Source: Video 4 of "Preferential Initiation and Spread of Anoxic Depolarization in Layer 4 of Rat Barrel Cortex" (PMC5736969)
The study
The authors cut 400 µm thalamocortical slices from 16–23-day-old Wistar rats, deprive them of oxygen and glucose (OGD; nitrogen replaces oxygen, sucrose replaces glucose) to mimic ischemia, and follow anoxic depolarization (AD), a wave of collective neuronal depolarization, with field potential electrodes and light transmittance imaging.

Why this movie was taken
It is one of four example slices used to compare how AD begins and travels. No dye or genetic marker is used. Left panel ("OIS"): optical intrinsic signal, the change in transmitted 775 nm light relative to baseline; brighter means more light passes. Right panel ("AD front"): the first derivative of that signal in false colour, showing where transmittance is changing; no colour scale is printed. Both panels show the same field, with layers L2/3, L4 and L5/6 labelled between them from top to bottom. 4× objective; no scale bar. The printed clock runs 0–60 s, about 1 s per frame; its zero relative to OGD onset is not stated. Playback 5×.

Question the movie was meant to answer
Where in the imaged field does AD appear, and how does it move across the slice and its layers?

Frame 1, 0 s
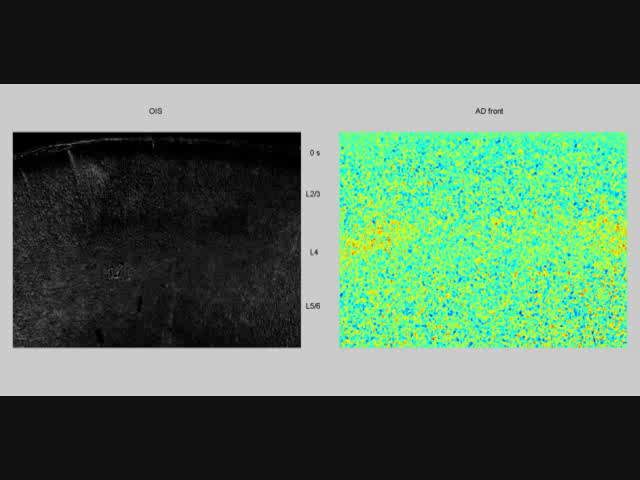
This is a living slab of rat barrel cortex, with the pial surface along its upper edge and layers 2/3, 4 and 5/6 beneath. Layer 4 receives most of the whisker input from the thalamus and relays it mainly to L2/3. Neurons and glia here normally spend much of their ATP on the Na⁺/K⁺-ATPase, which keeps K⁺ inside cells and Na⁺ outside. Without oxygen and glucose the pump fails. In other slice work, a large inward Na⁺ current and K⁺ efflux then depolarize neurons together, and outside the cerebellum this does not require glutamate receptors (PMC4011844). Na⁺, Cl⁻ and water enter, and the swollen cells and processes scatter less light, so transmittance rises. The signal therefore follows AD indirectly, through cell volume and tissue structure rather than voltage.

At clock 0 s most of the cortex has not depolarized, or at least shows no organized change: transmittance is near baseline and its derivative is mostly noise. The exceptions are two faint patches at about the level of L4, one at each lateral edge of the field, where the derivative departs from its surroundings. They may be AD starting at two sites, or entering from tissue outside the view. The weak brightness in upper L2/3 has no matching derivative signal, so it is probably an earlier or static difference.

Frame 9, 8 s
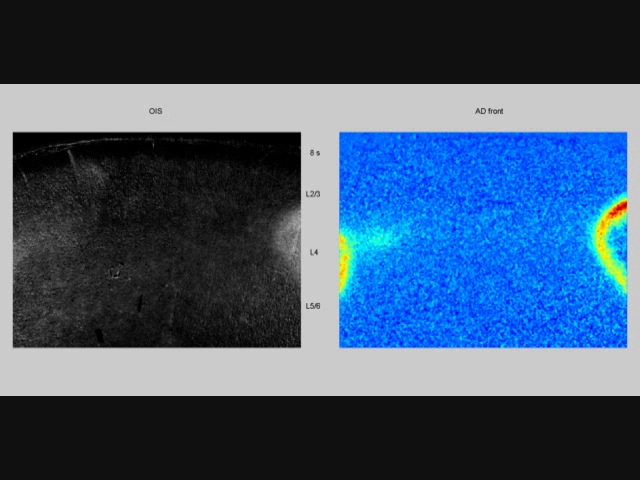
AD is now moving into this cortex from both lateral edges as two separate fronts. The first appears at about 3 s as a small focus in L4 at one edge, then grows into an arc reaching lower L2/3 and upper L5/6. Tissue behind the arc stays bright but its derivative falls, so cells there have probably swollen quickly and remain swollen, while those at the rim are just being recruited. K⁺ released by depolarized cells probably recruits their neighbours; the movie does not report it. The arc's steepest change lies toward L2/3.

The second front enters at the opposite edge by about 7 s, slightly deeper than the first but still first seen within L4. Both arcs are cut off by the edge, so their origins may lie outside the view.

Ahead of the second front, a diffuse L4 band persists without a sharp rim, its transmittance climbing steadily since 0 s, probably slow swelling before AD. By 7–8 s its derivative is slightly stronger a little way ahead of the front than in the gap between them. The faint patches at 0 s now look more like this prelude than AD itself. The overall derivative background shift is colour rescaling, because the scale follows each frame's own range.

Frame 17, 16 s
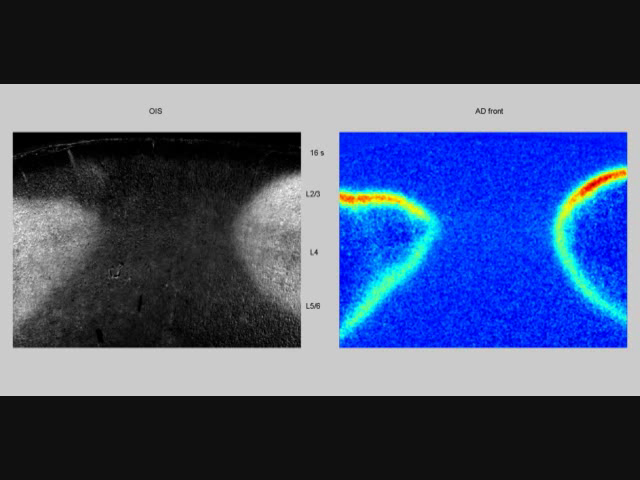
AD has now started at a third place, inside the field. The slow L4 prelude ahead of the second front concentrates into a focus in upper L4 that swells fastest at about 9–10 s, roughly a second before the tissue between it and the edge front. The edge front therefore did not simply sweep across that gap, and cells at the focus probably reached their depolarization threshold on their own. By 10–11 s the focus is a small ring whose outer wall already abuts the edge front; the shared wall fades by about 13 s, probably because cells caught between the two have already swollen.

The merged wave forms a wedge pointing along upper L4, and the opposite front also bulges furthest there. After about 11 s both tips move sideways at similar speeds, so most of the second wave's extra gain came from recruiting the new focus. Both waves have spread well into L2/3 and L5/6. Their steepest rims lie in L2/3, which could reflect faster or larger swelling, or different baseline scattering. The central cortex has not yet depolarized.

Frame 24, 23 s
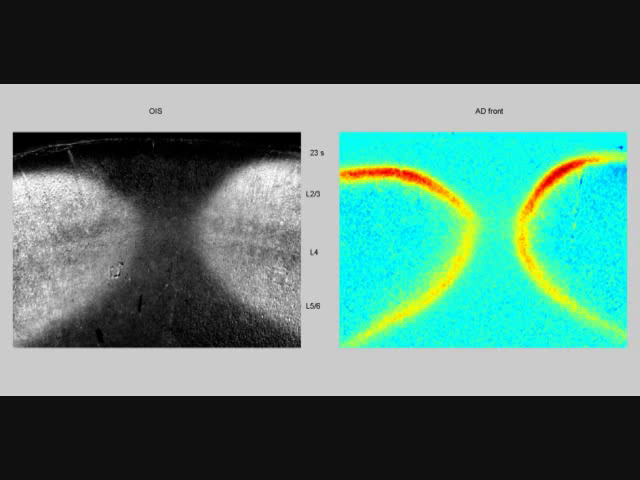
Both AD waves are closing on the last undepolarized cortex, narrowing the strip in upper L4 to less than half its width at 16 s. Their tips advance at nearly equal speed and no new focus ignites between them, so these cells are being recruited by the arriving waves, probably through K⁺ released at the rims. Transmittance between the tips has also been rising slowly since early in the movie, much more in upper L4 than in L2/3 or L5/6 of the same strip, which suggests that L4 cells swell before AD reaches them.

The merged wave's wedge has rounded as its deep flank filled out through L4 and upper L5/6, erasing the trace of its separate focus. Both waves still lead in upper L4 and trail in deep L5/6. The first wave's superficial rim flattens and weakens as it nears L1, which is still mostly dark. L1 has few neuronal somata, so AD may be slowing there, or its swelling may change transmittance little.

Behind the fronts, L2/3 brightens most while L4 keeps dimmer bands, so the optical change differs by layer, and signal size alone does not reveal AD strength.

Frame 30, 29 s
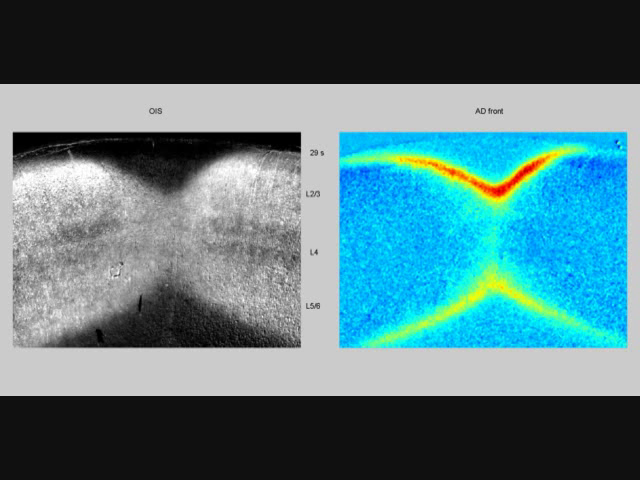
The two AD waves have collided, and the last undepolarized bridge of cortex between them has been recruited. They touch near the L2/3–L4 border at about 25–26 s. Neither wave passes through or rebounds: the derivative fades along their seam, probably because cells on both sides have already depolarized and swollen, leaving no excitable tissue. A faint strip at 29 s suggests the last-recruited cells are still swelling.

AD now continues only where responsive cortex remains, as one front climbing through L2/3 and another descending into L5/6. Each junction moves by closing the gap between converging fronts, so its speed overstates local propagation. Away from the junctions, the superficial rims slow and weaken at the L1 border, and the deep flanks also advance slowly. On the first wave's side lateral L1 has now begun to brighten, so AD is probably entering it.

Where AD passed earliest in lateral L2/3, transmittance is already falling. On the first wave's side it has dropped by roughly a tenth from its peak of several seconds ago, and the derivative there is below its surroundings. In other slice work dendritic beading follows AD within seconds and scatters light (PMC3137632), so it is a candidate, though partial loss of swelling would also dim the tissue.

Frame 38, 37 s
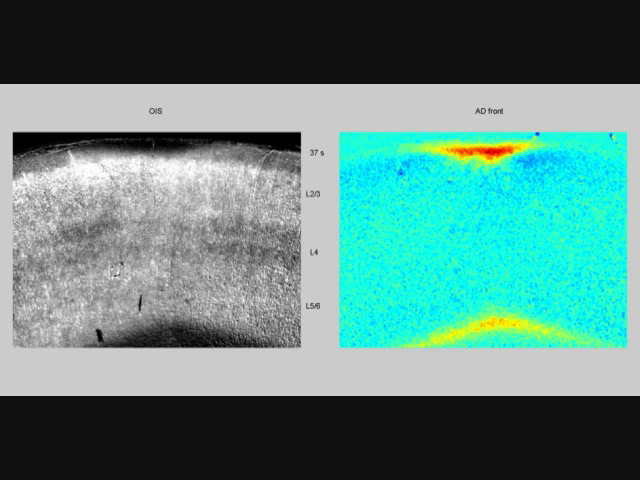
AD is finishing its sweep through the superficial cortex and persists deep only as one descending front. The V-shaped front has climbed out of L2/3 and flattened into a short band near the L1 border, while the deep cusp has rounded into an arc in L5/6. Each front's centre moves faster than its flanks, as expected when converging waves fill the remaining notch. The collision seam's derivative vanishes by about 32 s, so cells there have probably finished their rapid swelling, and no second wave follows.

L1 now passes moderately more light along both lateral parts, not only on the first wave's side, so it does respond, but weakly. Beneath it, uppermost lateral L2/3 has dimmed on both sides, more on the first wave's side, where AD arrived earlier and transmittance is now about a third below its peak; on the second wave's side the drop is about a fifth. Dendritic beading, perhaps in apical tufts, could cause this, though it is not resolved here. Deeper in L2/3 the fall is milder, and lateral L4 has hardly dimmed.

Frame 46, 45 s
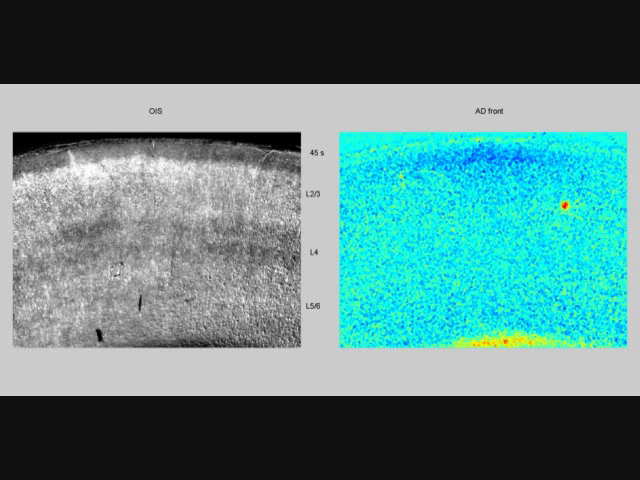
AD has now run its course in the superficial cortex, leaving only the deep front in view. The last undepolarized part of L1, its central stretch, is recruited by about 42 s: the superficial front reaches the pia, its derivative fades, and outer L1 settles at a similar modest brightness along most of its length. This confirms that L1 responds, though its transmittance stays well below that of L2/3.

Transmittance now falls behind that front. The derivative is lowest in central uppermost L2/3 and the adjoining L1 border from about 40–41 s, and the bright edge there has dimmed and retreated deeper. The lateral parts dimmed earlier, so the fall follows the order of AD's passage and is probably its consequence. It is not confined to the border: the rest of L2/3 is also dimming, more gently, while lateral upper L4 has been almost steady since AD passed. Dendritic beading fits; a small tissue shift could add to the change at the border but would not readily explain a smooth fall across L2/3.

In L5/6, AD descends steadily and is leaving the field, with only a small unresponded patch remaining. Brief point signals in L2/3 and lateral L5/6 reverse sign between frames, so they are probably particles rather than new foci.

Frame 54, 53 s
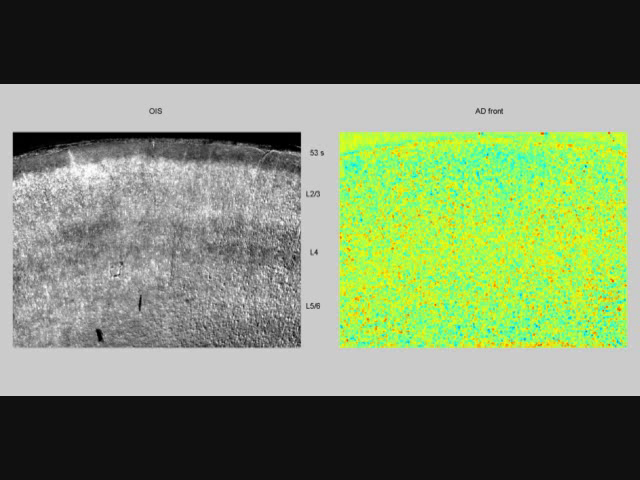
AD has now swept essentially all of the visible cortex. The deep front thins against the lower edge of L5/6 and leaves only a faint derivative trace by 53 s, while the last dark patch of L5/6 brightens to match its surroundings. The remaining cells there have therefore probably swollen. Whether AD stops just beyond the view or continues deeper cannot be seen.

No new focus or second wave appears, and the bright L2/3 and dimmer L4 bands persist. Transmittance stays far above baseline but is not constant: it drifts down through L2/3 and much of L5/6, while lateral upper L4 and outer lateral L1 hold steady, so this is not a uniform dimming of the lamp or display. Beading, or partial loss of swelling, could produce the drift. It need not mean recovery: in this preparation most L4 neurons permanently lose their membrane potential during AD (PMC7643106), whereas spreading depolarization in normally oxygenated cortex is usually followed by recovery.

Near the L1–L2/3 border the fall continues, but more slowly than at 45 s and with a more diffuse derivative, so the structural change there is probably slowing. The L2/3 point signal has gone, supporting a passing particle.

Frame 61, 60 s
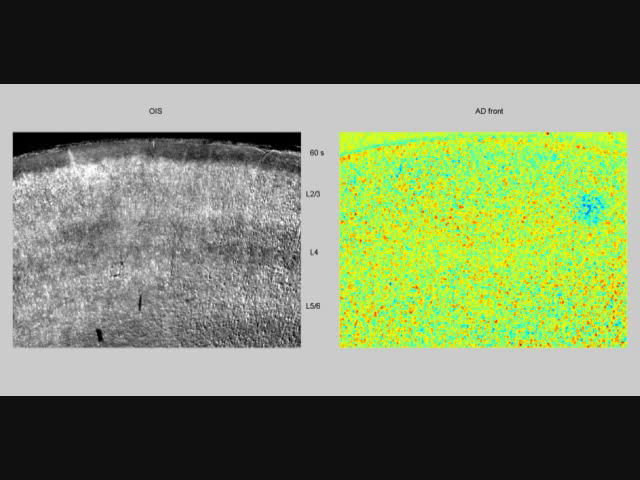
The cortex has passed into its post-AD state: every visible layer has been swept, and no tissue capable of carrying another wave is evident. The last deep trace at the lower edge of L5/6 lingers for a second or two, then fades into the noise. L2/3 stays brightest, L4 banded and L1 modest, all well above baseline, so much of the swelling probably persists because pumps without ATP cannot restore ion gradients. Transmittance is still slipping, however. Uppermost L2/3 has lost roughly a third to a half of its rise, the rest of L2/3 less, and lateral upper L4 almost nothing. The fall near the L1–L2/3 border continues at a lower rate than at 45 s, although its derivative hardly stands out from the noise. Beading on top of swelling, or some loss of swelling, would both fit.

The patch in lateral L2/3 at 60 s is probably not new AD: its derivative is negative, whereas AD here raises transmittance. A smaller dark spot in L4 at 55 s reversed sign a second later as another appeared deeper, as drifting particles would; the 60 s patch may be one out of focus.

Overall, AD probably arose within upper L4 at one site and appeared at L4 level at both edges, spread along L4 and into L2/3 and L5/6, and reached central L1 and deep L5/6 last.

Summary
Without oxygen and glucose, cortical cells cannot sustain the Na⁺/K⁺-ATPase. In other slice work, inward Na⁺ current and K⁺ efflux then depolarize neurons together, without needing glutamate receptors in most grey matter (PMC4011844); cells swell, scatter less light and transmit more. This movie therefore tracks AD through tissue optics, not voltage.

At 0 s the tissue shows only faint, diffuse changes at L4 level near both lateral edges. AD appears in L4 at one edge by about 3 s and, slightly deeper in L4, at the other by about 7 s. A third focus ignites within upper L4 at about 9–10 s and merges with the second front by about 13 s. The two waves advance furthest along upper L4, meet near the L2/3–L4 border at 25–26 s, and annihilate, probably because each meets already depolarized tissue. One remaining front climbs through L2/3 to central L1 by about 42 s; the other leaves deep L5/6 by 53–55 s. No second wave follows. Transmittance stays well above baseline to 60 s but falls from its peak behind the fronts, most in uppermost L2/3 and least in lateral upper L4.

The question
The movie answers this partly for origin and clearly for spread. One AD site very probably began inside the field, in upper L4, where cells swelled about a second before the tissue separating them from the edge front. The edge fronts first appear within L4 (0–8 s), but either may have started outside the view. Both waves lead in upper L4, and their local advance is also fastest in L4: about a fifth to a quarter faster than in mid-L2/3 and one and a half to two times faster than in deep L5/6. After collision, the remaining fronts move in opposite directions, toward the pia and toward deep L5/6 (29–45 s); central L1 and deepest L5/6 are recruited last. One slice cannot show that L4 onset is general, and the clock does not give latency from OGD onset.

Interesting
First, a diffuse L4 signal precedes the sharp fronts, and the internal focus arises from it. The same slow rise runs along upper L4 into the central strip, where L2/3 barely changes. L4 neurons or glia may swell early and reach threshold locally, perhaps barrel by barrel. I am fairly sure of the sequence, unsure of the cause. Layer-specific K⁺ electrodes and voltage imaging, followed by barrel staining, would test it.

Second, transmittance falls within seconds of its peak. Uppermost L2/3 loses roughly a third to a half of its rise by 60 s, starting on the first wave's side by 29 s and centrally from about 40 s; lateral upper L4 hardly changes, so the fall is not a display or lamp effect. Apical dendrites may be beading, or some swelling may be lost. I am confident of the fall, not its mechanism. Two-photon imaging of sparsely labelled dendrites, with motion tracking, could separate these.

Third, L4 ends dimmer than L2/3 although AD begins there. Swelling may differ between layers, or baseline scattering may; early onset need not mean a larger optical response. The difference is clear, the explanation a guess. Simultaneous field potentials, extracellular-volume measurements and imaging in each layer would test it.

